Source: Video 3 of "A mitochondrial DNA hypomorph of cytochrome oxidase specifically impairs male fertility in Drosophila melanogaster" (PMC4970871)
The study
The authors study flies carrying COII G177S, a single amino acid change in the mitochondrially encoded subunit II of cytochrome c oxidase. They test what it does in males and females, and whether the nuclear genetic background matters.

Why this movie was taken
It is one of three sperm motility movies. The other two show sperm from w1118 males with wild-type mtDNA (Video 1) or COII G177S mtDNA (Video 2). Here the sperm come from a representative male with COII G177S mtDNA and a heterozygous w1118/Oregon R nuclear background, raised at 29°C. Unfixed sperm were pushed out of the seminal vesicle with a needle into PBS containing two dyes, and imaged at once under a coverslip by fast (resonant-scanner) confocal microscopy. Green: MitoTracker Green, which labels mitochondria independently of membrane potential. Red: MitoTracker CMXRos, whose labelling depends on membrane potential. Single panel. The printed clock runs from 0 to about 7 s; scale bar 25 µm. The iSkysoft logo is a software watermark.

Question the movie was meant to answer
Do these sperm move, and how does each sperm's movement relate to its staining with the two dyes?

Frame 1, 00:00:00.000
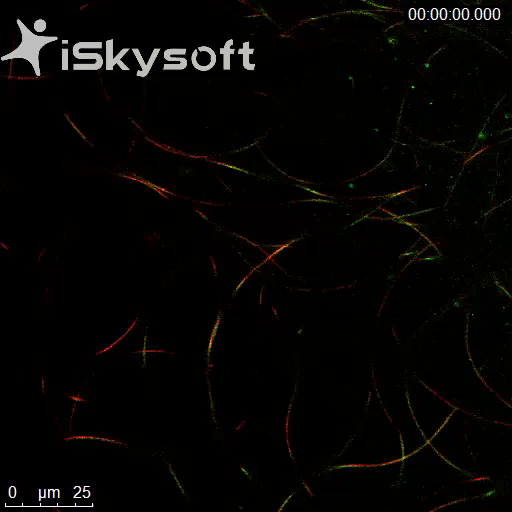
These are mature Drosophila sperm just released from the seminal vesicle, where males store them until mating. Each is known to be nearly 2 mm long and almost all tail: an axoneme whose dynein motors bend it, flanked by two giant mitochondrial derivatives formed when the spermatid's mitochondria fused and elongated. The dyes therefore trace the tail itself, and the short arcs here are probably stretches of much longer tails crossing a thin optical plane, so one arc need not be one sperm.

Cytochrome c oxidase passes electrons to oxygen and pumps protons, helping maintain the inner-membrane potential. A defect in subunit II could lower that potential and, if the tail depends on mitochondrial ATP, weaken beating. The experiment asks whether sperm with the variant on a mixed nuclear background still move, and whether movement tracks potential.

At this instant many tails carry both dyes, so at least some mutant mitochondria appear to be polarized. The balance varies: some stretches are dominated by CMXRos, others by MitoTracker Green, suggesting differences in potential between or along tails, although uneven dye access could contribute. The tails lie in smooth, crossing curves, some probably bundled. A single frame cannot show whether they are beating.

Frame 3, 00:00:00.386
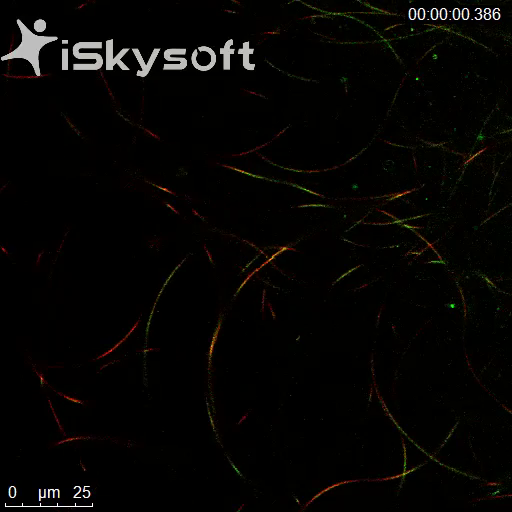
At least some of these mutant sperm are moving: tails change shape and position within 0.2 to 0.4 s while neighbours stay put, which rules out simple drift of the whole preparation. The wide U-shaped tail above the centre shifts sideways by about 3 µm, the tail at the lower edge goes from an upward-opening arc to an S-curve, and a long arc carrying mostly MitoTracker Green enters the plane beside the central bundle. Dynein-driven bending would do this, although a beating sperm can also drag a passive one, and tails rising into focus seem to appear from nowhere.

The central arc and several short stretches barely move, perhaps because they are bundled, pinned by the coverslip or immotile. Dye balance does not yet sort movers from non-movers: the shifting U and S tails carry both dyes, as does the still central arc, and one stationary stretch is strongly CMXRos-labelled. Polarized mitochondria therefore do not guarantee visible movement over this short interval.

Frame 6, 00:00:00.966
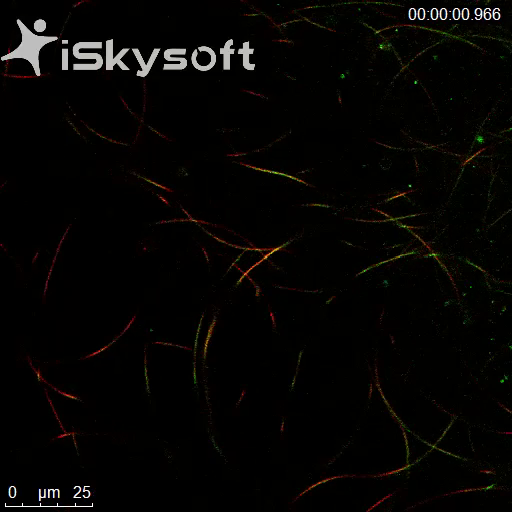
The mutant sperm keep moving, and the motion is local: some stretches of tail are redrawn every 0.2 s while others hold position. The wide U-shaped tail shifts, fades and is almost gone by 0.97 s, having probably bent out of the optical plane. Curved tails carrying much CMXRos appear above the central crossing by 0.77 s and persist. To the right, a tail rich in MitoTracker Green shows as a long arc where only a short stretch was visible 0.2 s earlier. Dynein-driven bending probably causes this, but sampling is too slow to follow a beat, and a moving neighbour could push a passive tail.

The central crossing and the left CMXRos-rich cluster move little, so dye balance still does not sort movers from non-movers: stretches dominated by either dye change, and polarized ones stay put. CMXRos is also known to bind thiols and remain after loading, so it may report earlier rather than present potential.

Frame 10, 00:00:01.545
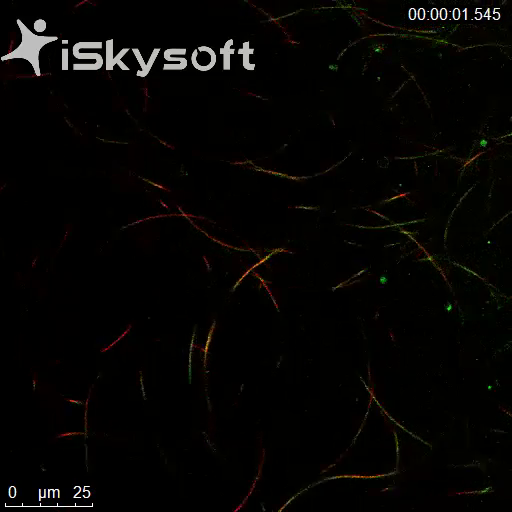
The mutant sperm beat intermittently, or at least move in and out of view repeatedly: a stretch that looks still can reorganize within one frame. The left CMXRos-rich group, which I called nearly still, holds its shape until 1.16 s; by 1.35 s its slanting tails have given way to an upright arc. Above the centre, a straight stretch is replaced by a wide U by 1.16 s, much like the one that faded earlier. The S-shaped tail at the lower edge largely disappears at 1.35 s and returns, slightly shifted, at 1.55 s. Probably dynein-driven bends sweep the same long tails through the optical plane, though other tails could be taking their places.

CMXRos-rich and mixed-dye stretches are thus among the movers, consistent with polarized mitochondria supporting motility. Yet the mixed-dye central stretch still barely shifts, and a MitoTracker Green-rich arc disappears from view near it and returns, so staining still does not predict movement. Some stretches have paled to grey, probably from video compression, not depolarization.

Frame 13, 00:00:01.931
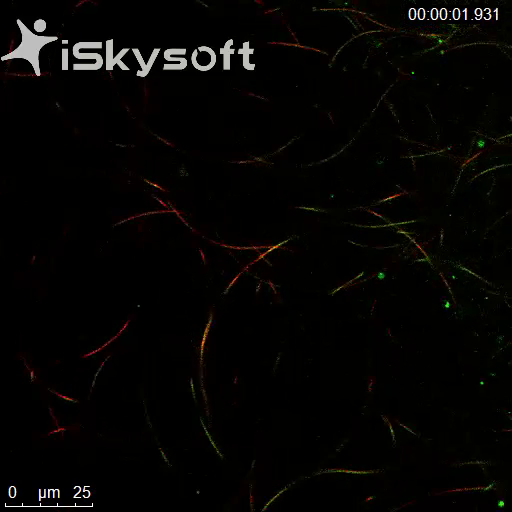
The mutant sperm continue to move, and stretches dominated by either dye take part. Left of the centre, a CMXRos-rich stretch lengthens from about 11 to 17 µm by 1.74 s and then holds, while a tail with more MitoTracker Green below it extends into a long arc and largely fades by 1.93 s. The MitoTracker Green-rich stretch beside the central upright tail shortens, then signal reappears lower along that tail. At lower right, two crossing tails break up into short fragments. Dynein-driven bends probably tilt long tails through the optical plane, so the visible pieces need not be growing, shrinking or sliding.

The central mixed-dye arc, nearly still until now, shifts by about 2 µm and shows a longer stretch. Some round bodies, probably passive, also move by one to two micrometres, so flow or tugging neighbours could explain this small shift, but hardly the larger local reshaping. Movement still does not sort by dye balance, so a weak CMXRos share does not mark a tail as immotile.

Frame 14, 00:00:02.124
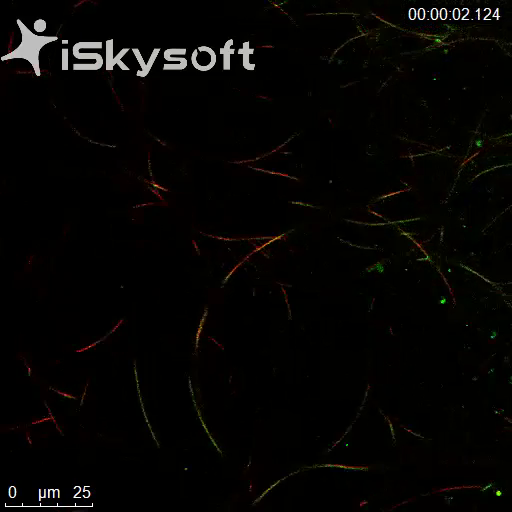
The mutant sperm are now partly being carried and partly bending. The left CMXRos-rich tail, the central mixed-dye arc and the long tail at the lower edge all shift about 2 to 3 µm up and left without much change in shape, and nearby round bodies move with them by about 2 µm. Fluid flow, perhaps stirred by beating tails, or a small slip of the preparation probably contributes. This strengthens the passive explanation for the central arc's earlier shift. Tails in the right-hand tangle shift least, by about 0.5 to 1.5 µm, probably because they are entangled or pinned.

Flow does not easily explain local reshaping, although tilting in a current could mimic some of it. A long pale arc above the centre disappears, a CMXRos-rich stretch appears nearby, and the upright central tail's visible length falls from about 30 to 13 µm. The faded tail richer in MitoTracker Green to its left returns as a 25 µm arc. Dynein-driven bending through the plane remains likely, again in tails of differing dye balance.

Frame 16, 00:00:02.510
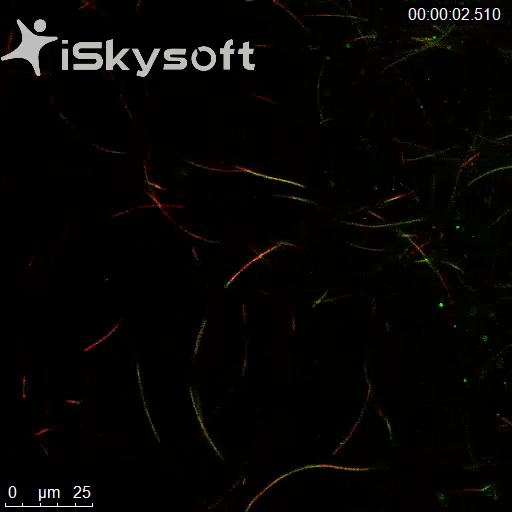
The mutant sperm keep bending locally while the earlier upward drift partly reverses: by 2.51 s many tails, and the bright round body beside the right-hand tangle, settle back by about 1 to 2 µm. Left of centre, short CMXRos-rich pieces give way by 2.51 s to a continuous arc of about 25 µm, while the wide tail over the central arc fades. The central arc's lower end drops about 2 µm with its surroundings, but its upper end now finishes in a hook about 4 µm lower. A faint CMXRos-rich thread crosses the arc's upper part at the same moment, so the hook may be a second tail rather than a bend of the arc itself.

Above it, a CMXRos-rich stretch is replaced within 0.2 s by a longer one richer in MitoTracker Green. Because CMXRos is largely retained, this probably shows another stretch or tail entering the plane, not depolarization, so dye balance is hard to assign to one sperm. The slanting, strongly CMXRos-labelled tail to the left shifts only about 1 to 1.5 µm, so strong staining still does not guarantee movement.

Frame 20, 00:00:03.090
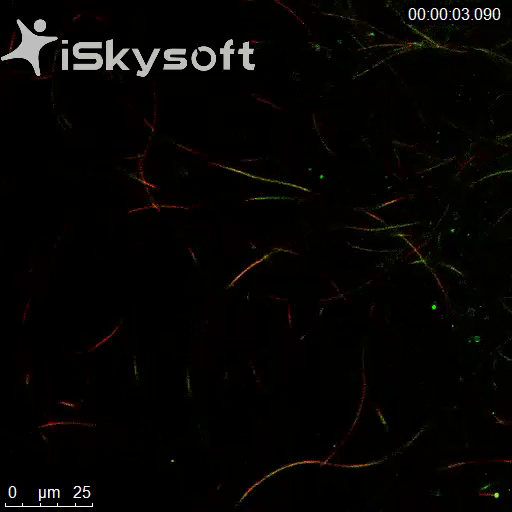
The mutant sperm keep sweeping stretches of tail through the plane, and two tails now begin to separate at the centre. By 2.90 s the central arc runs straight to its upper end while a CMXRos-rich stretch crosses it; by 3.09 s the hook is back, with the arc's lower end still within about 1 µm. The hook therefore probably belongs to the crossing tail, which comes and goes over a nearly still arc, although a bend of the arc is not excluded.

The lower-edge tail gives a clearer change. At 2.70 s its right limb comes into view, taking the visible length from about 40 to 65 µm as a continuous S, and it stays so. That is far too fast for growth and probably shows a bend flattening into the plane.

The stretch above the arc turns CMXRos-rich at 2.70 s, then richer in MitoTracker Green again by 3.09 s. Because CMXRos is largely retained, different stretches probably replace one another. Two MitoTracker Green-rich arcs below the centre hold until 2.90 s, then shrink from about 20 to 7 µm. The slanting CMXRos-rich tail on the left and much of the right-hand tangle barely move, so staining still does not predict movement.

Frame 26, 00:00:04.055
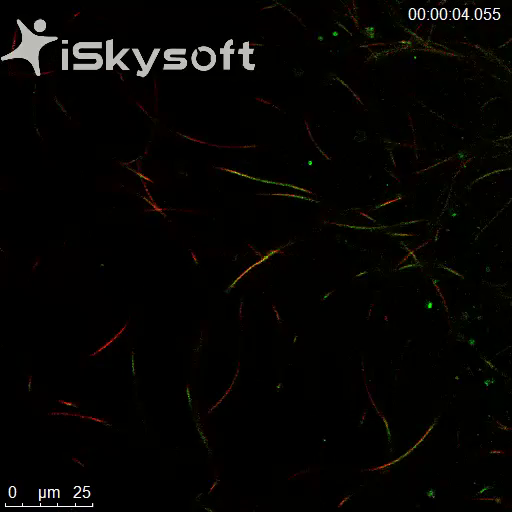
The mutant sperm keep rearranging locally with little overall flow: the bright round body by the right-hand tangle shifts only about 1 µm. The long S-shaped tail at the lower edge holds until 3.28 s, then loses its left half from view over about 0.6 s, while its right end persists as an arc, so part of it probably bends out of the plane.

The upright tail meeting it seems to reverse its lower bend. At 3.67 s, however, CMXRos-rich and MitoTracker Green-rich branches are visible together, so focus may be passing between two tails rather than one flipping. Similarly, the central arc runs straight again by 4.06 s as a CMXRos-rich stretch crosses its upper end, further support for a separate tail making the hook.

The slanting CMXRos-rich tail on the left and the mixed-dye pair above the centre barely move, so polarization-dependent staining still does not predict motion.

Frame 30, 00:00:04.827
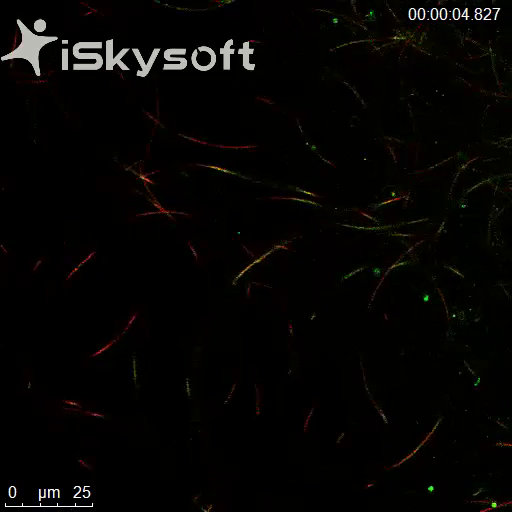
The mutant sperm keep bending, and one tail gives the clearest sign yet of a tail arching through the optical plane. In the mixed-dye pair above the centre, which I had called nearly still, the upper tail's middle fades by 4.63 s while its two ends remain roughly aligned. Probably one tail is lifting or dipping in the middle; two overlapping tails remain possible. Dynein could drive this, but so could a push from a neighbour.

At far left, above the still slanting tail, a CMXRos-rich tail is in view by 4.25 s and changes in every new frame, showing about 10, 12, 21 and then 11 µm. Right of centre, a CMXRos-rich stretch lengthens downward from about 11 to 22 µm by 4.44 s and then persists. Below the central arc, a CMXRos-rich curve disappears, returns and disappears again. Such switching fits repeated bending, sampled too slowly to give a beat rate. The central hook also returns by 4.25 s, probably as the crossing tail.

Round bodies drift up by about 2 to 5 µm, so flow contributes, while several tails, including the slanting CMXRos-rich one, barely shift. Both dye balances still include movers.

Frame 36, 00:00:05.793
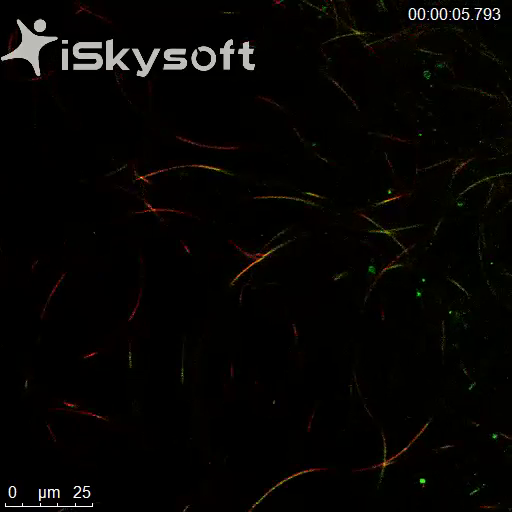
The mutant sperm keep reshaping, and strongly CMXRos-labelled tails now give some of the clearest movement. The slanting tail on the left, my repeated example of a still one, holds about 17 µm in view until 5.21 s; within 0.2 s only about 6 µm at its lower end remains, and an upright CMXRos-rich arc appears beside it and lengthens to about 27 µm by 5.60 s. The earlier stillness was therefore a pause or temporary restraint, if this is one tail bending out of the plane. The far-left tail above it, which had been changing all along, nearly vanishes at 5.21 s, returns at about 18 µm, then steepens.

Below the central arc, a CMXRos-rich stretch reaches about 17 µm at 5.21 s, then shrinks to a remnant by 5.60 s. A MitoTracker Green-rich arc to its right lengthens, then mostly vanishes between 5.60 and 5.79 s. The lower-edge S-curve regains its left half by 5.79 s. Dynein-driven bending through the plane probably explains these changes.

Much of the field, tangle and round bodies included, shifts down together by 1 to 2 µm at 5.21 s, too little to account for them. A CMXRos-rich tail now crosses the central arc distinctly, further supporting a crossing tail as the source of its hook.

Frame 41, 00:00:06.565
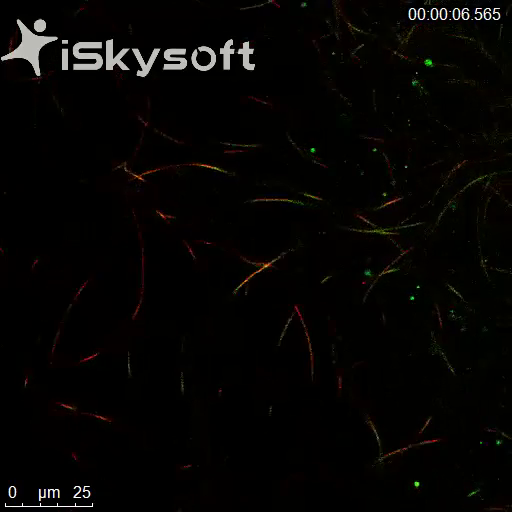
The mutant sperm keep moving as the record nears its end, often by brief excursions that leave part of the tail almost where it began. The central mixed-dye arc nearly vanishes at 6.37 s, leaving a pale hooked trace, and is back by 6.57 s; probably it bent out of the plane and returned. That trace further suggests a separate crossing tail made the hook.

At far left, the restless CMXRos-rich tail lies about 9 µm higher by 5.99 s, is lost from view, then a longer arc of about 26 µm occupies its area. The slanting tail to its right, still for the first 5 s, keeps only its short lower remnant, while the upright CMXRos-rich arc beside it stays in view. The lower-edge S-curve is complete at 5.99 s, about 68 µm, and loses its left half within 0.2 s. A MitoTracker Green-rich arc at right extends downward to become one of the longest visible.

Round bodies drift only about 2 µm, so dynein-driven bending remains the likelier cause. The lowest-left CMXRos-rich tail barely moves. Polarization-dependent staining is thus compatible with motility, but does not predict it here.

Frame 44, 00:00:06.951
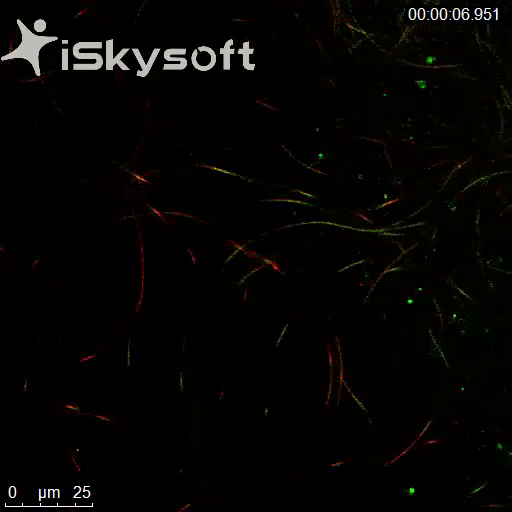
The mutant sperm are still moving as the record ends. By 6.76 s the central mixed-dye arc is gone from its place while the CMXRos-rich tail across its upper end stays, so the hook most likely belongs to that second tail. At the same time, a MitoTracker Green-rich tail to the right goes from about 24 to 60 µm visible, then partly fades at its left end. That is far too fast for growth and probably shows a bend settling into the plane; because its left end runs nearly parallel to the arc's former course, about 6 µm away, the arc may be part of it, displaced. By 6.95 s a pale stretch of about 10 µm lies along the arc's old course again.

CMXRos-rich tails move too: the tall far-left arc disappears, and by 6.95 s two parallel 20 µm stretches, or one looped tail, lie right of the lost inverted V. Round bodies shift only 1 to 3 µm, in differing directions, so a shared current is a poor explanation. The lowest-left CMXRos-rich tail still hardly moves.

These sperm are thus visibly motile, many with dye retention suggesting polarized mitochondria, but staining does not separate movers from non-movers. Whether the nuclear background matters requires comparison with the other movies.

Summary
Drosophila sperm are almost all tail: an axoneme bent by dynein, flanked by two giant mitochondrial derivatives. Cytochrome c oxidase helps maintain their inner-membrane potential, which could support ATP for beating; fly sperm can also use glycolysis (PMC11418169). In these COII G177S sperm, many tails carry both dyes from 0 s, suggesting polarized mitochondria. By 0.39 s some tails reshape while neighbours hold still. Around 2.1 s, and again at 5.2 s, much of the field shifts together by about 1 to 3 µm, but local reshaping continues. The lower-edge tail grows in view from about 40 to 65 µm at 2.7 s, loses its left half from 3.3 s, regains it by 5.8 s and loses it again by 6.2 s. A slanting, strongly CMXRos-labelled tail on the left, nearly still apart from shared shifts, collapses to a remnant after 5.2 s. At 6.4 s the central arc nearly vanishes, returns, and is gone from its place at 6.8 s, when a MitoTracker Green-rich tail shows about 60 µm in the plane. Dynein-driven bending through the thin optical plane probably explains most of this, with flow, entanglement and pushing by neighbours contributing. Visible lengths are not true lengths, and one image per 0.19 s cannot follow the roughly 12 Hz beat known for the fastest control sperm (PMC9915733).

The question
The sperm clearly move: compare 0, 1.55, 2.51, 4.83 and 6.95 s. The other movies give scale. After about 1 s, roughly 51% of tail signal here still has tail signal within 1 µm, against 80% with wild-type mtDNA (Video 1) and 97% with COII G177S in w1118 (Video 2), where tails are nearly static. This fits motility restored by the heterozygous nuclear background, but each movie is one field from one male, and shared shifts inflate the change here.

How movement relates to staining is not resolved. The legends to Videos 1 and 2 say CMXRos preferentially stains motile sperm. Here CMXRos-rich stretches are somewhat more changeable (75% persist over 0.19 s, against 86% of MitoTracker Green-rich ones), but the difference comes from the right half, where round bodies and entangled tails inflate the green class; the left half, with few green-rich stretches, does not show it. In Video 2, CMXRos-rich tails stay still. So retained CMXRos does not by itself predict movement. Whole sperm cannot be followed, tails cross, video compression pales moving tails, and CMXRos, which binds thiols and persists after potential is lost (PMC11083894), may report earlier potential.

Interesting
1. Dye balance varies along apparently continuous tails. The lower-edge tail is richest in CMXRos at its middle dip at 3.09 s and again, after leaving and returning, at 5.99 s. Potential could differ along a tail or between its two derivatives; twisting or overlap could mimic this. Confidence is low to moderate. Test: image isolated, flattened sperm with TMRM, before and after FCCP, in mutants and controls.

2. The CMXRos share falls from about 0.8 on the sparse left to 0.5 toward the right-hand tangle. Video 1 shows a similar gradient and Video 2 does not, so it is not a simple effect of the mutation. Crowding may limit dye or oxygen, or sperm may differ in condition. The pattern is fairly sure, its cause unknown. Test: dilute sperm, swap dye order and map several fields.

3. Some tails pause, then move abruptly, as the slanting left tail does after about 5.2 s. This could reflect intermittent axonemal activity, release from a tangle or a push. The pause is fairly sure, its origin uncertain. Test: high-speed volumetric or dark-field imaging of separated sperm, with dynein inhibition to identify passive motion.

